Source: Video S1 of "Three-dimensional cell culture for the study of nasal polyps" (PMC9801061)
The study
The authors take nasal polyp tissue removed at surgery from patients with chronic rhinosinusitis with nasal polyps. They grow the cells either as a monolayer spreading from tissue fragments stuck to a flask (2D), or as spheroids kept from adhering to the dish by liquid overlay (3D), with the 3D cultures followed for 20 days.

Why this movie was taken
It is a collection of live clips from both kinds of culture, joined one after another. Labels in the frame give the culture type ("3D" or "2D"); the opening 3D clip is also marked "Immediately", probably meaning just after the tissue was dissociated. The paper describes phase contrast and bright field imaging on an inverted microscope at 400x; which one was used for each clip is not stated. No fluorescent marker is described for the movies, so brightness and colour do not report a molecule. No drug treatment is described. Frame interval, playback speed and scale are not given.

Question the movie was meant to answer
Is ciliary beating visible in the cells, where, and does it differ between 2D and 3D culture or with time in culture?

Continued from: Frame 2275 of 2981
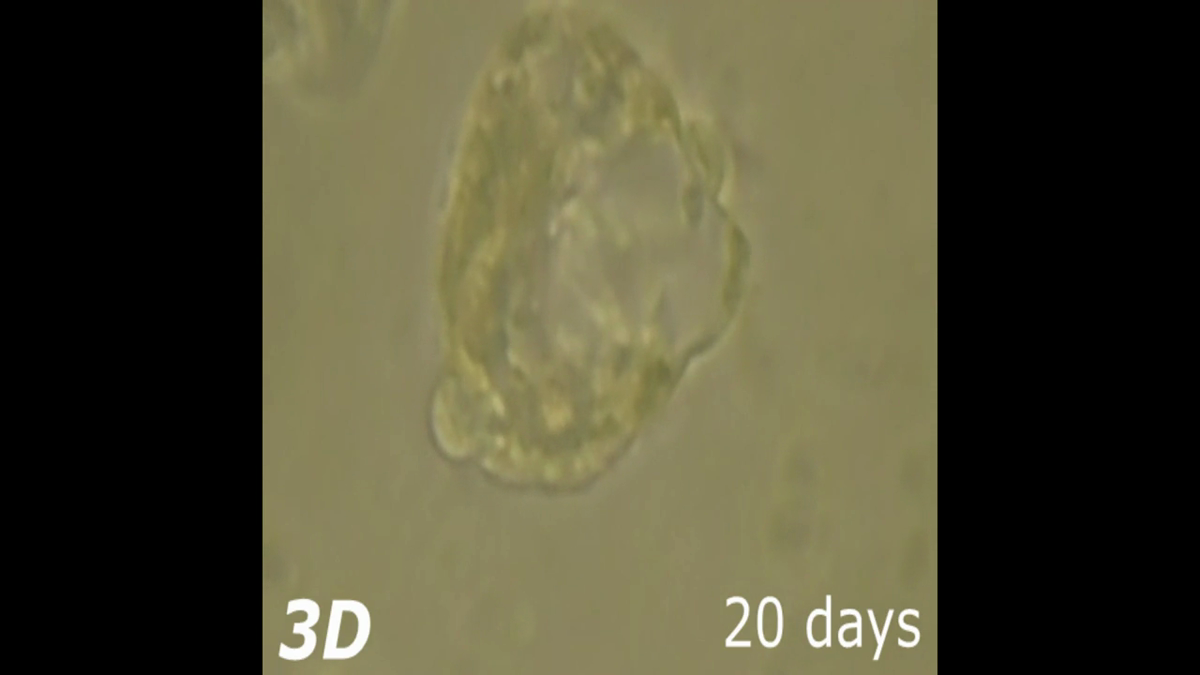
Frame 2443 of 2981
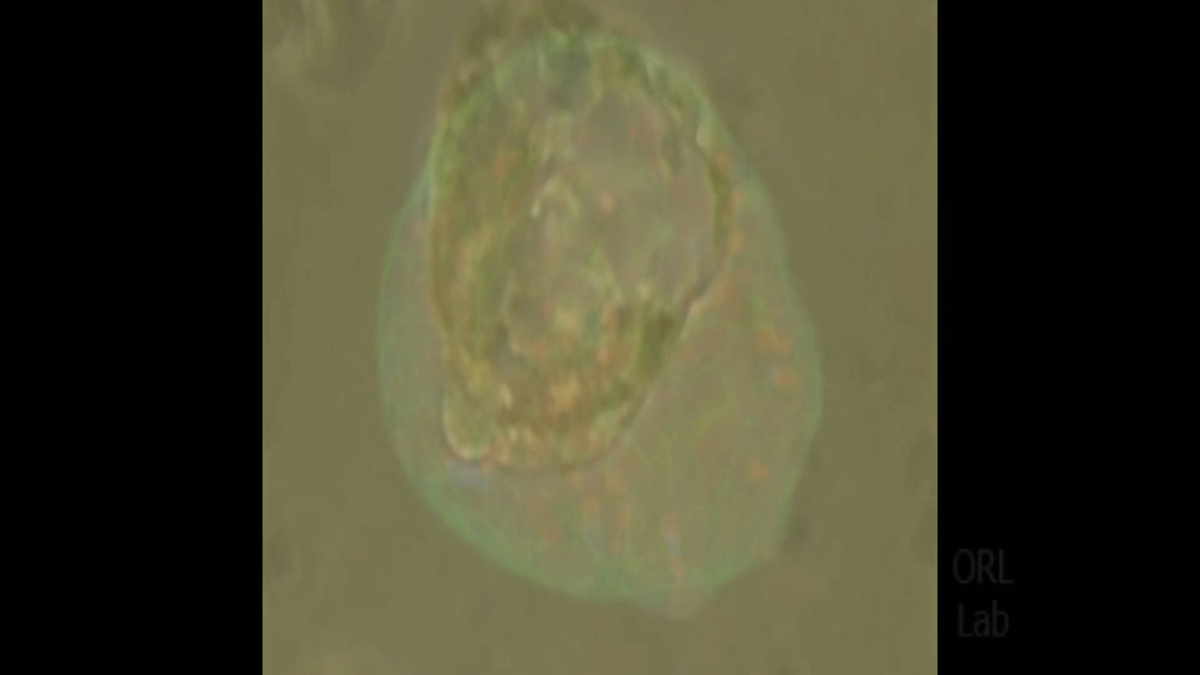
The 20-day cyst stays intact and keeps turning slowly counterclockwise, by about another seven degrees at the same gentle pace. The thin wall moves on toward the tapered end while the granular side lags, and the attached rounded cell becomes tucked in against the granular pole as the view of it changes. The cavity, folds and thick granular side keep their arrangement, so this is a coupled cell layer turning as one body, not remodelling. Debris beyond the cyst and the neighbouring aggregate shift slightly in the same direction, so whole-field drift explains part of the displacement, but not the turn. Its steadiness fits a weak, lasting drive such as a few outward-facing cilia, or a slow local current; no fringe is resolved to choose between them.

The large smooth body that appears around the cyst is another image dissolving in with a lab caption, not swelling, a new membrane or fusion. The 3D series thus ends with prolonged cohesion shown, and with motion suggestive of cilia but strokes unseen.

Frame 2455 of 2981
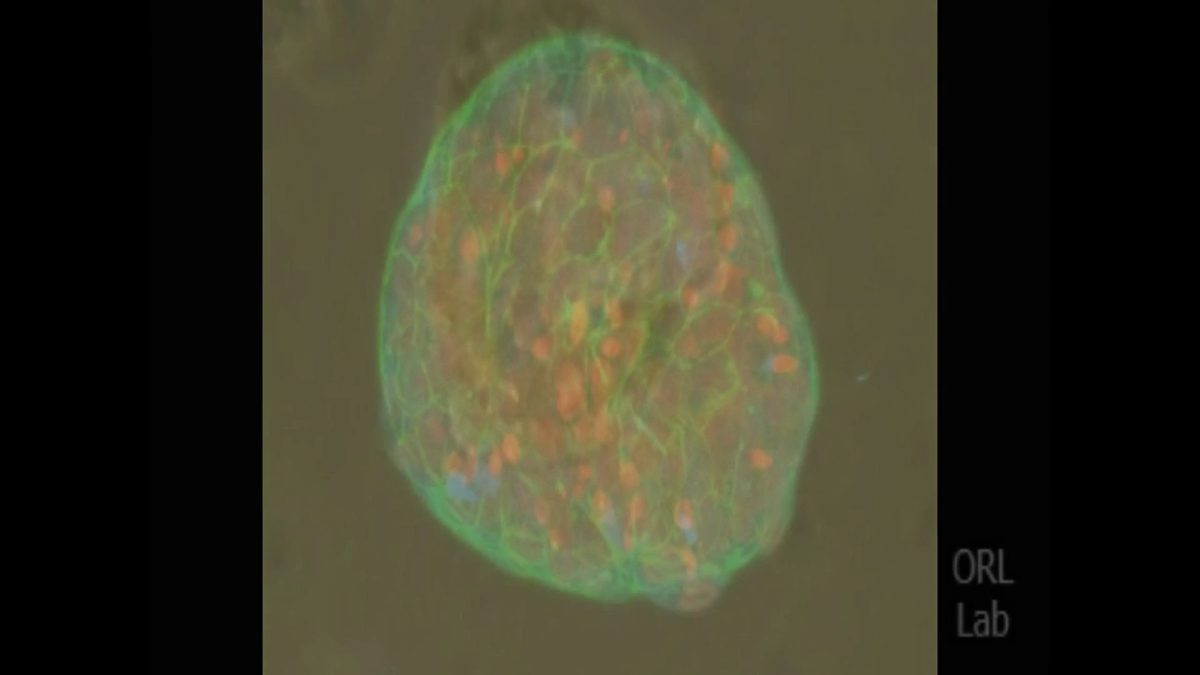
A stained spheroid is replacing the live 20-day cyst, so this interval contains no new culture behaviour. Its signal strengthens everywhere together, which makes the brightening a dissolve rather than expression switching on, and the cyst's wall fades rather than breaking down. Cells in its middle already slide slightly past a nearly still flank. That shear without any change of outline probably comes from turning the view through a recorded volume, since live cells would not slip together at such speed.

The spheroid's cells meet along a continuous polygonal network, which fits junctions or the actin-rich cortex of an epithelium. The oval bodies inside are probably nuclei, or cells positive for some marker. The strong outer rim may be cortex at the free surface or a layer of cells seen edge-on. A few small patches carry a third signal that could mark any of several cell products. No stain is identified, and neither is this sample's age or origin.

If it is a polyp spheroid, it supports the earlier inference that junctions hold the unattached cells together. It cannot show beating, so the ciliary question rests on the live clips.

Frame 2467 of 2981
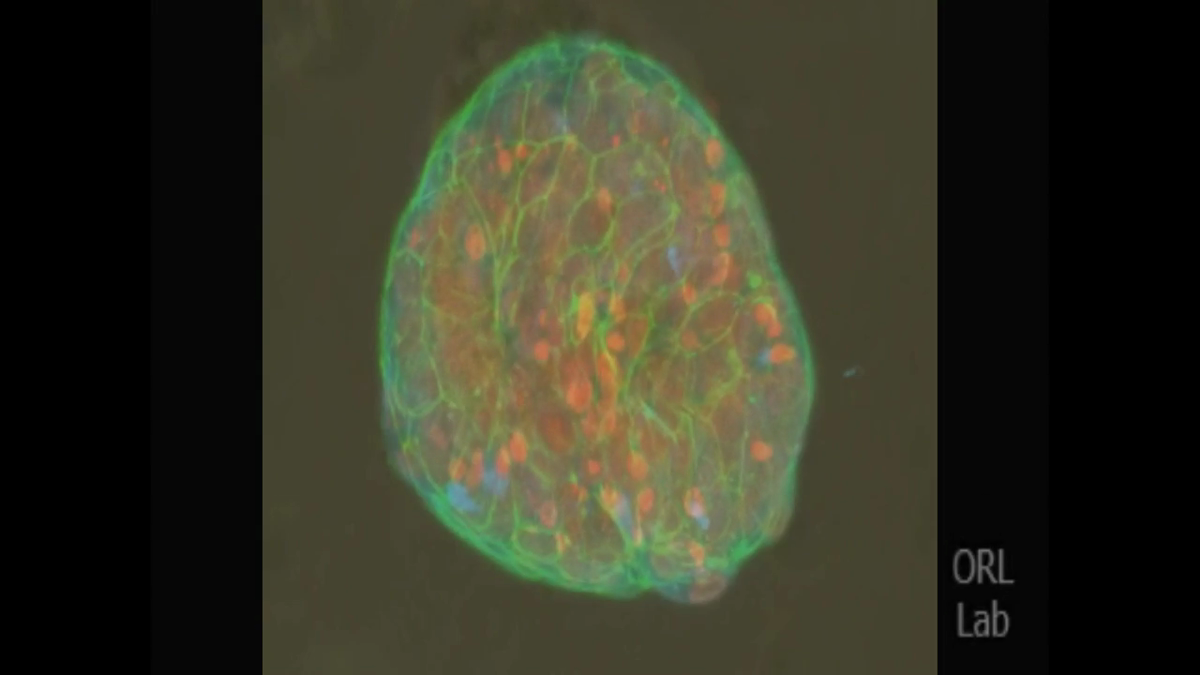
The stained spheroid holds together as one solid, many-layered cell body. Its cells keep shifting at different rates with depth: nuclei-like bodies in the middle slide one way, while those near one margin slide the other, and two neighbouring patches of the third signal draw apart, yet the outline barely changes. That parallax fits a rotating view of an image stack, probably of fixed cells. The speck outside the spheroid swings along with the adjacent margin, which argues against cilia spinning the spheroid through the medium.

The rotation suggests that cell borders and nuclei-like bodies occupy several depths, under a rim that is probably actin-rich cortex or flattened surface cells. If this is a polyp spheroid, it is more tightly packed than the thin-walled cysts filmed live. The stains remain unidentified, so they show neither cilia nor beating.

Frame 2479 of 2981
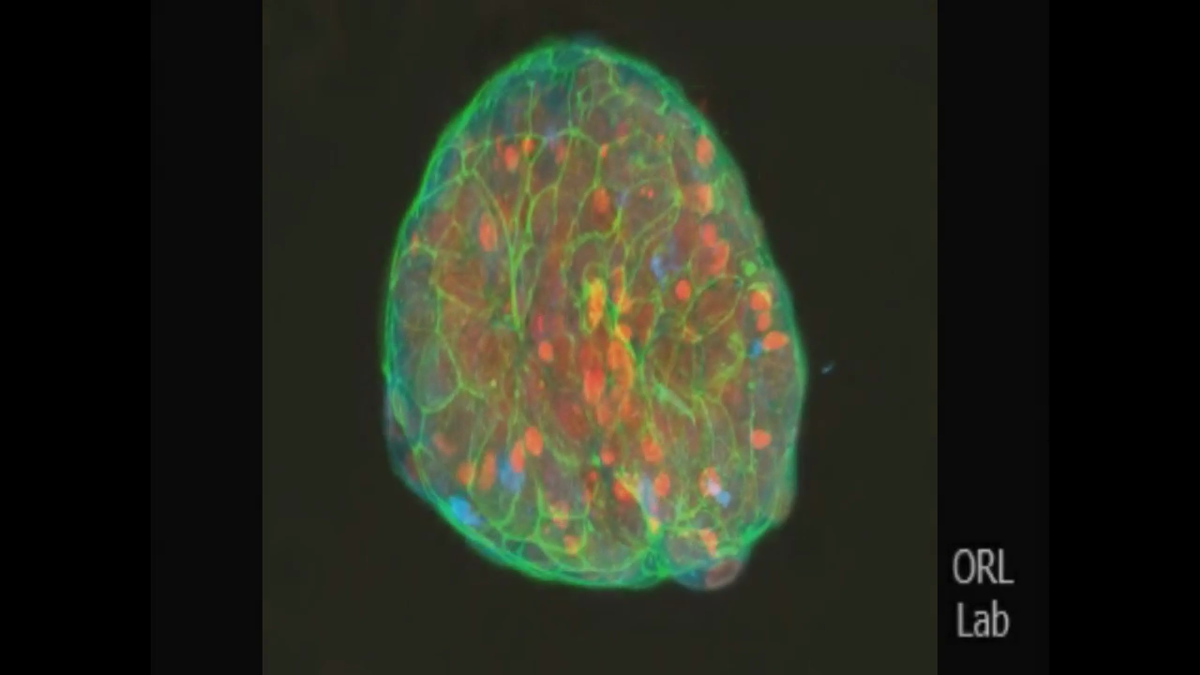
The stained spheroid's cells keep their neighbours and polygonal outlines as the view turns, so this is still a rigid structure seen from changing angles, not cells migrating or cilia driving rotation. Nuclei-like bodies along one flank slide inward while those in the middle and near the base slide the other way. The outside speck closes on the margin by the same turn, so it is not being captured.

With the cyst's image nearly gone, tissue order is clearer. Many cells are elongated, and their borders converge on a few bright internal seams, while thin parallel lines beneath the rim suggest flattened surface cells. In polarised epithelia, such convergence can mark apical surfaces meeting at a narrow lumen. If so here, "solid" was too strong, and any cilia might face inward; tightly folded layers are an alternative. Only scattered nuclei-like bodies are bright, perhaps a marked subset or an effect of depth. No cilia are identifiable.

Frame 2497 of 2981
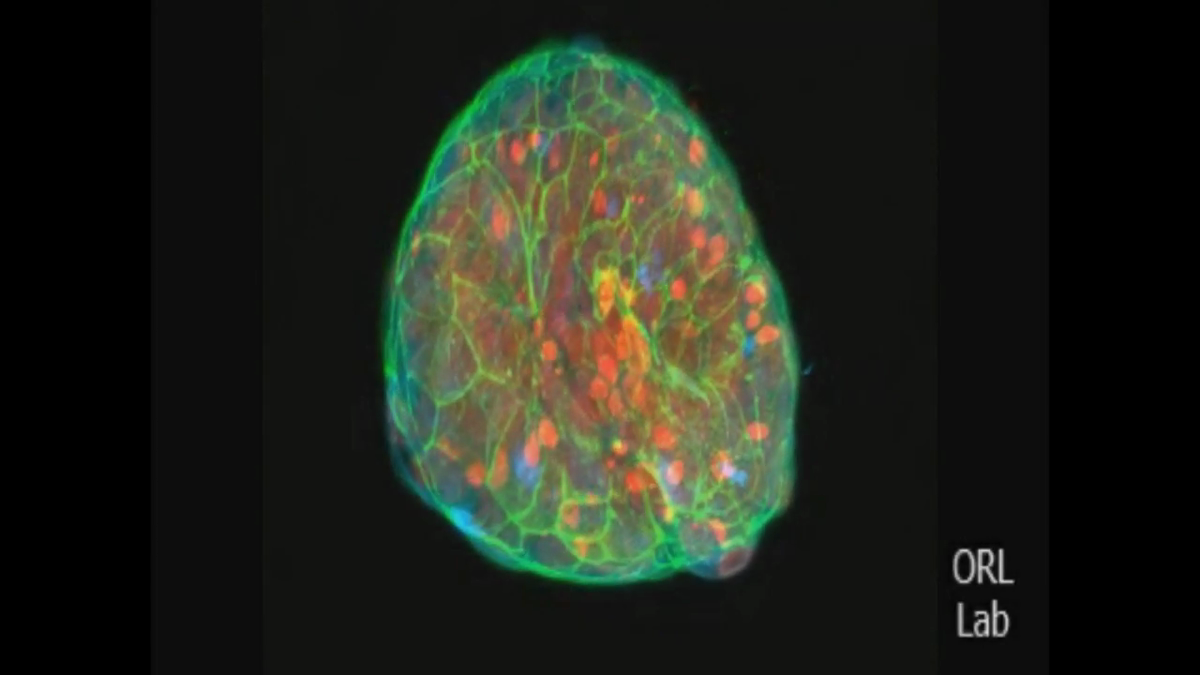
The stained spheroid shows no cell behaviour here: its cells stay fixed in place while the view keeps turning, and the turn sorts true neighbours from cells that only overlap in depth. In the core, a merged clump of signal between the bright seams separates into several distinct nuclei-like bodies. The interior there is probably packed with cells, which weakens my earlier suggestion of a lumen at that spot, though bodies in front of or behind a narrow one could hide it.

Below the core, a border-stain speck slides over a nuclei-like body, and a third-signal patch comes to overlap another. Such mixed signal is therefore partly line-of-sight overlap, not proof of two products in one cell. Near the base, polygonal borders now more clearly frame single oval bodies, supporting nuclei inside tightly joined cells. The rounded body at the basal notch stays attached; it may be a loosely held or extruding cell. No cilia are identifiable.

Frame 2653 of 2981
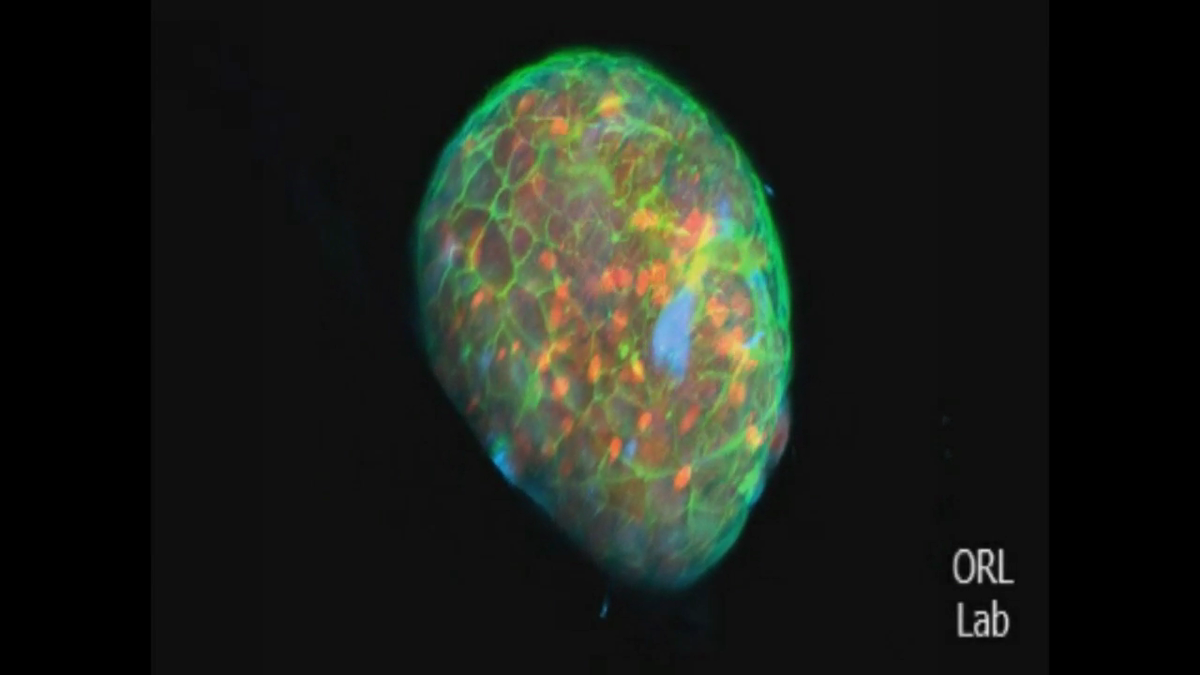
The stained spheroid's cells still do nothing of their own here; the caption "3D Reconstruction" confirms that the turning is a view through a recorded volume, not ciliary spinning. The turn shows a regionally varied tissue. A large third-signal patch, first seen edge-on at the basal margin, swings across the near face while staying joined to a thick border-stain band that arches around a darker space. Seen face-on, it spans several nuclei, so it is probably surface mucus at a pore or fold, matrix, or a cell clump; without the stain's identity I cannot choose.

Another rounded compartment, with a thick edge, holds several nuclei-like bodies in projection, so not every outline need be one cell: some may enclose cell groups or cavities. One flank looks straight, then later the opposite lower one does, suggesting a flattened face or the limit of the imaged depth. No cilia are identifiable.

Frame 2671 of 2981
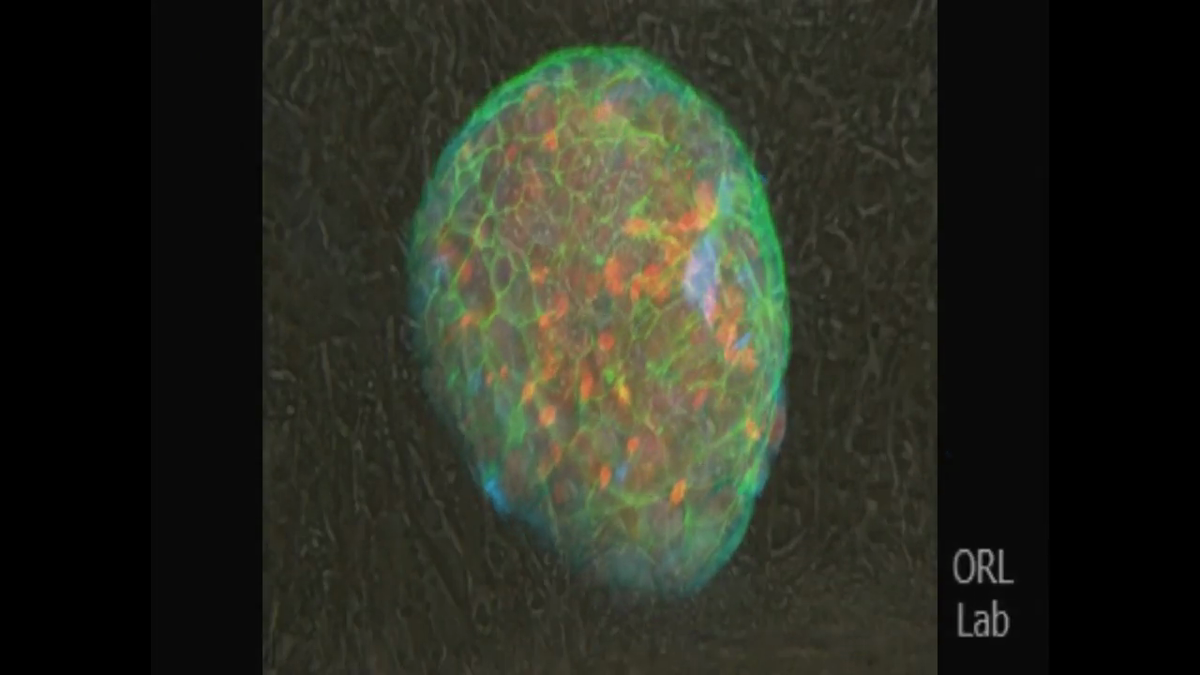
A spread, crowded layer of cells is now coming into view behind the stained spheroid, almost certainly the start of the 2D series, although no culture label is shown yet. The two only overlap in a dissolve, so the spheroid is not attaching to this layer or growing out of it. Many of the new cells look long and thin, and near the spheroid's lower flank they lie roughly parallel, whereas elsewhere their outlines are shorter and less ordered. Cells that grip plastic generally spread through integrin adhesions and align as they crowd. Such shapes could be fibroblasts migrating from the polyp stroma or flattened epithelial cells that have lost their columnar form; neither would be expected to carry many motile cilia.

In the spheroid, the large third-signal patch swings toward the flank and narrows as the view turns, which favours a thin surface sheet such as mucus or matrix over a rounded cell clump. No beating can be judged yet.

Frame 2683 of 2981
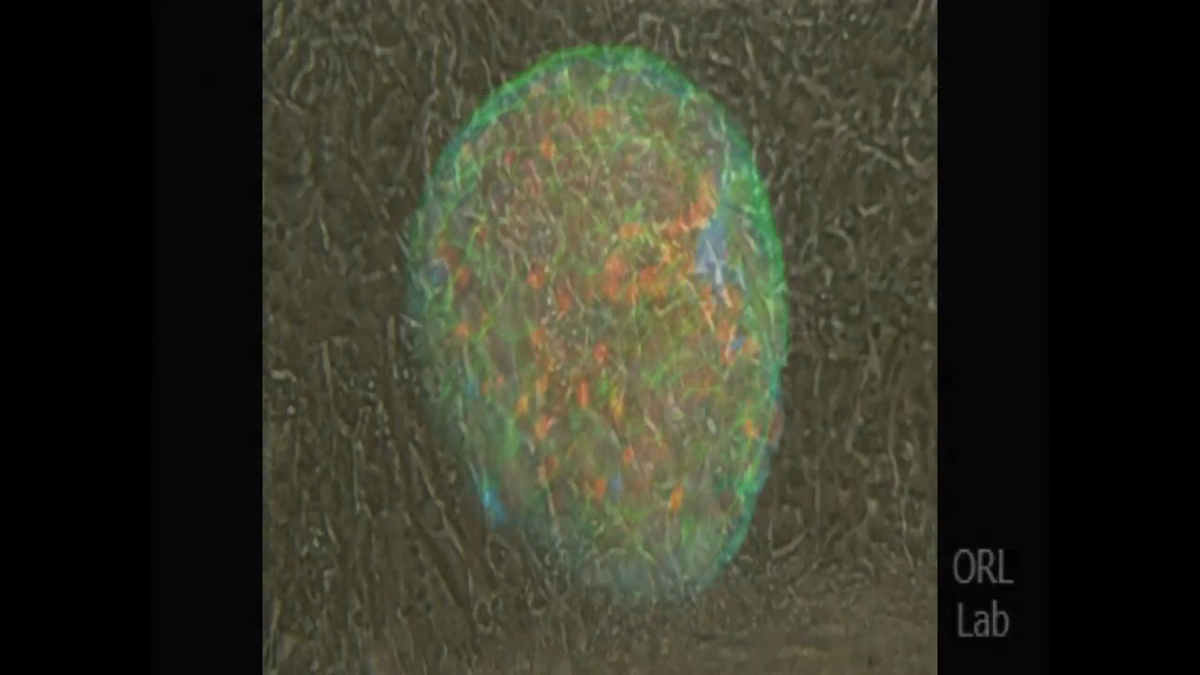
The 2D cells now show more clearly as a crowded, nearly continuous layer, and they keep the same places and shapes as the spheroid fades over them, so the layer is being revealed, not spreading or dividing. Long cells lie side by side in a bundle beside the spheroid's lower flank, while shorter, curved cells elsewhere point in many directions. Crowded, adherent cells commonly align with their neighbours through contact guidance, so this may be a patch of local order. The long bundle now looks more like fibroblasts than a cobblestone epithelium, though stretched epithelial cells remain possible without a marker.

Small refractile bodies scattered among them could be rounded, dying or dividing cells, or debris. A smoother strip along the lower edge lacks clear cell borders and could be tissue fragment, matrix or cells out of focus. No cilia are resolved, and the dissolve would hide any weak flicker.

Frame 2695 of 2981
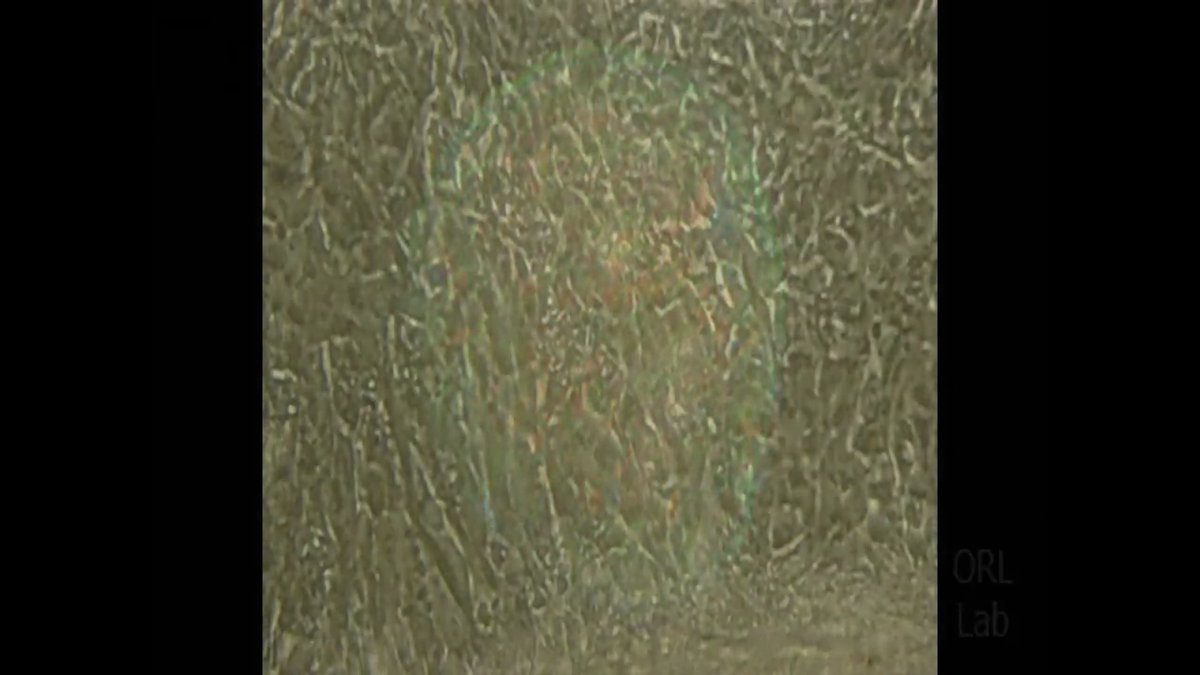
The adherent cells do not visibly move or divide. They form a near-continuous sheet whose now-exposed middle keeps every resolvable cell in place as the spheroid's image fades. The long, roughly parallel cells continue into this area, so the aligned region is broader than the local bundle I described. Farther across, it gives way to shorter, curved cells with mixed orientations. Crowded, spindle-shaped cells elsewhere form such domains as neighbours steer one another, which again makes stromal fibroblasts likely, though flattened epithelial cells or a mixture remain possible.

A knot of small refractile bodies interrupts the alignment near the centre. It could be rounded, dying or dividing cells, loosely attached epithelial cells, or debris. The smoother strip at the lower edge still lacks clear cell borders, so a piece of the original fragment remains only a guess. No localised flicker stands out, but this stretch is too short, and the dissolve too strong, to rule out ciliary beating.

